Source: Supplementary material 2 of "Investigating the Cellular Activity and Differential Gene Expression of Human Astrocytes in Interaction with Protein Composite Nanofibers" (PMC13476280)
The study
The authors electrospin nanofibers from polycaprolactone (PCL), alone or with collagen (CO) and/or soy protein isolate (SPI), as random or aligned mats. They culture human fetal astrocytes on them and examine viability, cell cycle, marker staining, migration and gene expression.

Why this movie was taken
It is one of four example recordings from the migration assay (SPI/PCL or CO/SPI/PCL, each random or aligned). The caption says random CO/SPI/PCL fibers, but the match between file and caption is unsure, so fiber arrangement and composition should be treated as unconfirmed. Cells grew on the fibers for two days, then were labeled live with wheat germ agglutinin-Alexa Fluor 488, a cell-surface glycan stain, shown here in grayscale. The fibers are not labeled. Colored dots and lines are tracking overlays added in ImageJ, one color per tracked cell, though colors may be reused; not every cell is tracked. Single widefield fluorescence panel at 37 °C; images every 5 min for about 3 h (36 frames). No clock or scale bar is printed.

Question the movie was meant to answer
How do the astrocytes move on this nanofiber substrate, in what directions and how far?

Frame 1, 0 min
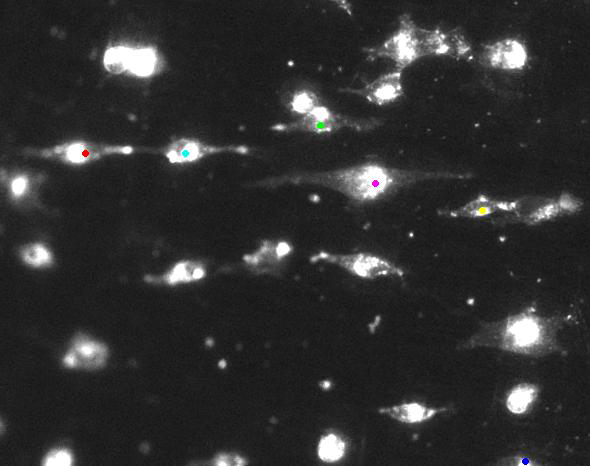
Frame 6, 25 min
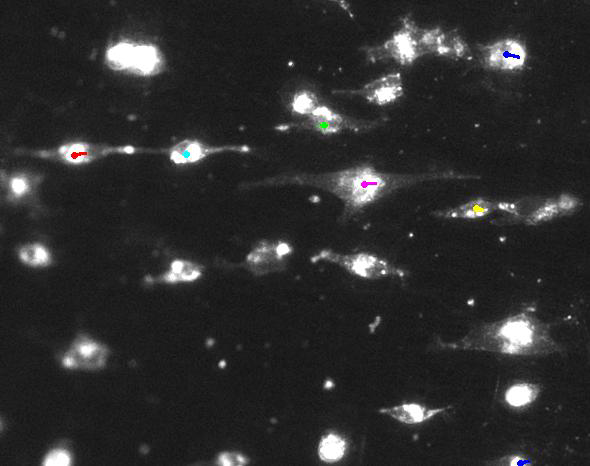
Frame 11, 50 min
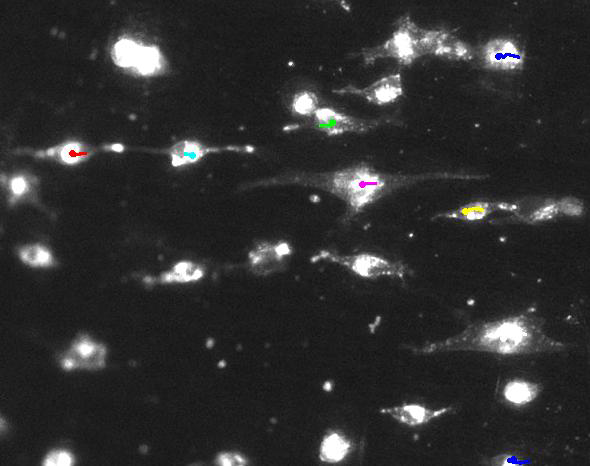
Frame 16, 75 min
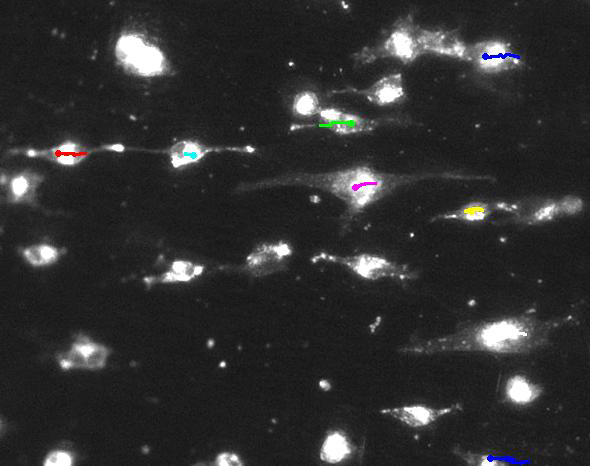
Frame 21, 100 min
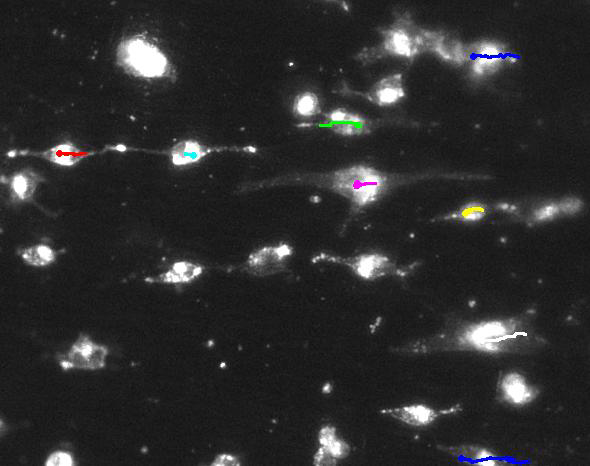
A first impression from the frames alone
A bright bead on the bridge between two tandem cells reverses direction as the cells separate. Frames: one bright bead stays on the strand between the bodies throughout. It moves left together with the red-tracked body at about 25-75 min, then drifts back toward the midpoint while the cyan-tracked body steps right, so the pair ends up wider apart with the bead again near the middle. The arrangement is roughly mirror-symmetric, with a terminal swelling on each outer process. Inference: a fixed adhesion is unlikely. A bead that sits where tension from the two cells balances would fit a midbody remnant on a persistent bridge between sister cells, a membrane swelling on a shared process, or a contact between two overlapping processes. If it follows the balance, the bead would report which cell is pulling harder. The notes describe the motion; the return toward the midpoint and the mirror symmetry are the added points.

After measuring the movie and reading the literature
Moving bead on a strand between two astrocytes
In one pair of astrocytes, a bright swelling on the thin strand between them moves toward one cell and then part of the way back; whether it reports a balance of pull was not tested, and three other swellings in the same movie move on processes with no visible partner cell, so an ordinary process swelling is the simplest reading.

What is seen: one bead, on one strand, in one pair, reversing once. It is there in 36 of 36 frames, and background drift is about 1 px or less. It jumps right 6.7 px at frames 3-4, moves left 18.4 px to frame 13, returns 8.4 px by frame 25, then holds. The bodies meanwhile part from 111 to about 130 px. The left leg ends at 60 min, exceeds the red body's movement more than twofold, and the return is partial: 0.46 of the way from red to cyan, against 0.49 at the start and 0.395 at the extreme. So a fixed adhesion is ruled out for the bead itself.

What is untested: cause and identity. Continuity, tension, division history and midbody content cannot be read from this movie.

The tension-balance idea has mixed measurements. For it: bead position follows the body midpoint (r 0.69), midpoint steps correlate over all frames (0.39, p 0.023), and the bead moves with cyan in frames 13-25. Against it: the midpoint step correlation drops to 0.28 (p 0.12) without the first frames and 0.12 after frame 13; cyan steps show none (-0.20, p 0.24); the midpoint moved 0.2 px while the bead moved 8.4. Late steps are close to position noise, so these nulls are weak. Frames 3-4 look like a brief approach of the cells, but the body steps barely exceed those of other cells; only the bead jump stands out.

The simplest reading, at about 55%, is a swelling or tip of the red cell's trailing process overlapping a strand from cyan. A taper leads from red into the bead, although early blur adds to it, and bead steps follow red (0.61). Three other swellings in this movie move on processes with no visible partner, chosen because they moved; only one is on an independent cell. One moves in MOESM1; one in MOESM4 stays put. A strand step fixed at x 102.4 px from frame 22 suggests attachment (inferred). The return leg is not explained by retraction, and a continuous tube with a moving bulge remains possible (20%). A midbody remnant is unlikely on size, subject to saturation and unknown pixel size.

The tandem bead was found in 0 of 3 other movies (sampled frames). No source figure could be opened; the text read and the gene-table supplement do not mention it. The nearest opened paper shows WGA-stained strands between human astrocytes. What remains is a single, unexplained partial return.

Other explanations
1. Tension-balance marker (about 10%; can overlap with 3). Untested: tension was not measured, and body midpoint is only a stand-in.
For: bead position correlates with the midpoint (level r 0.69 all frames, 0.63 f5-36); steps correlate with midpoint over all frames (r 0.39, p 0.023); in f13-25 the bead moves with cyan (level r 0.87 after f13); at f3-4 the pair closes, the bead jumps 6.7 px, strand contrast rises from 27 to 51 and the strand region shows its largest change of the movie (15.9, next 11.0).
Against: midpoint step correlation falls to 0.28 (p 0.12) in f5-36 and 0.12 (p 0.59) after f13; cyan steps give -0.20 (p 0.24) and 0.01 (p 0.95); the midpoint moved 0.2 px while the bead moved 8.4 px (f13-25); right strand bows 1-2 px.
Limits: the same test does detect red, but cyan steps and late bead steps are near the 1 px position noise, so these nulls are weak. The level correlations are slow trends of one pair. At f3-4 the body steps measured in a check (+2.8 red, -1.3 cyan) are barely above or within those of other cells (-2.3 to +2.3); only the bead jump stands out. Strand contrast may rise because glow from bead and body overlaps in the shorter gap.
2. Midbody remnant between sisters (about 5%). No division seen. Large: 8 px transverse FWHM, 13 px long, against 3-4 px for in-focus puncta and a body about 38 px long. Saturation inflates this and pixel size is unknown.
3. Continuous membrane tube with a moving bulge (about 20%). Fits both strands and both legs; continuity untested.
4. Debris riding on the strand, or other (about 10%). Drift excluded by; focus change cannot move a bead sideways and back.

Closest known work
Nearest opened: PMC5719970 (passages). Human astrocytes joined by thin WGA-stained, actin-containing protrusions that carry aggregates between cells. Same: human astrocytes, WGA, strands between cells. Differs: stem-cell-derived, alpha-synuclein-loaded, no fibres mentioned in the passages, no bead reversal in the passages read. Left as new: only one bead's partial return on one strand, without identity.
PMC5741660 (opened; passages): actin waves run from soma to tip of hippocampal neurites, 2.2 um/min, with transient tip retraction. Same: travelling structure, as for the left swelling. Differs: neurons, actin label; speeds not comparable without pixel size.
PMC5823655 (opened; passages): fibroblast daughters pull an intercellular bridge until it ruptures without a midbody. Same: two cells and a bridge. Differs: known daughters; no bead position in passages read.
PMC5532600 (opened; passages): swelling of the proximal leading process in migrating neurons, stated as not found in other migrating cell types.
Abstracts only: PMC7018976 (beaded nanotubes, model), PMC9950420 (swellings on retraction fibres), PMC6168249 (bidirectional actin blobs in dendrites).

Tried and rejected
Crops in checks missed the pair; repeated in checks. A check failed (syntax); rerun as a check. The left-swelling tracker in a check stuck to the body edge, so its step correlation with the bead (0.55) is discarded; a check's peak list is used. The MOESM1 kymograph crossed the overlay and was not used. The tracker on cell (365, 264) gave only a slow 400 to 406 px drift and is not counted as a moving swelling. An earlier draft said the tension-balance reading was unsupported and that other bodies showed no comparable step at f3-4; both were too strong given the level correlations, the weak late test and a check. Searches were short keyword queries, so no exact match is weak evidence.

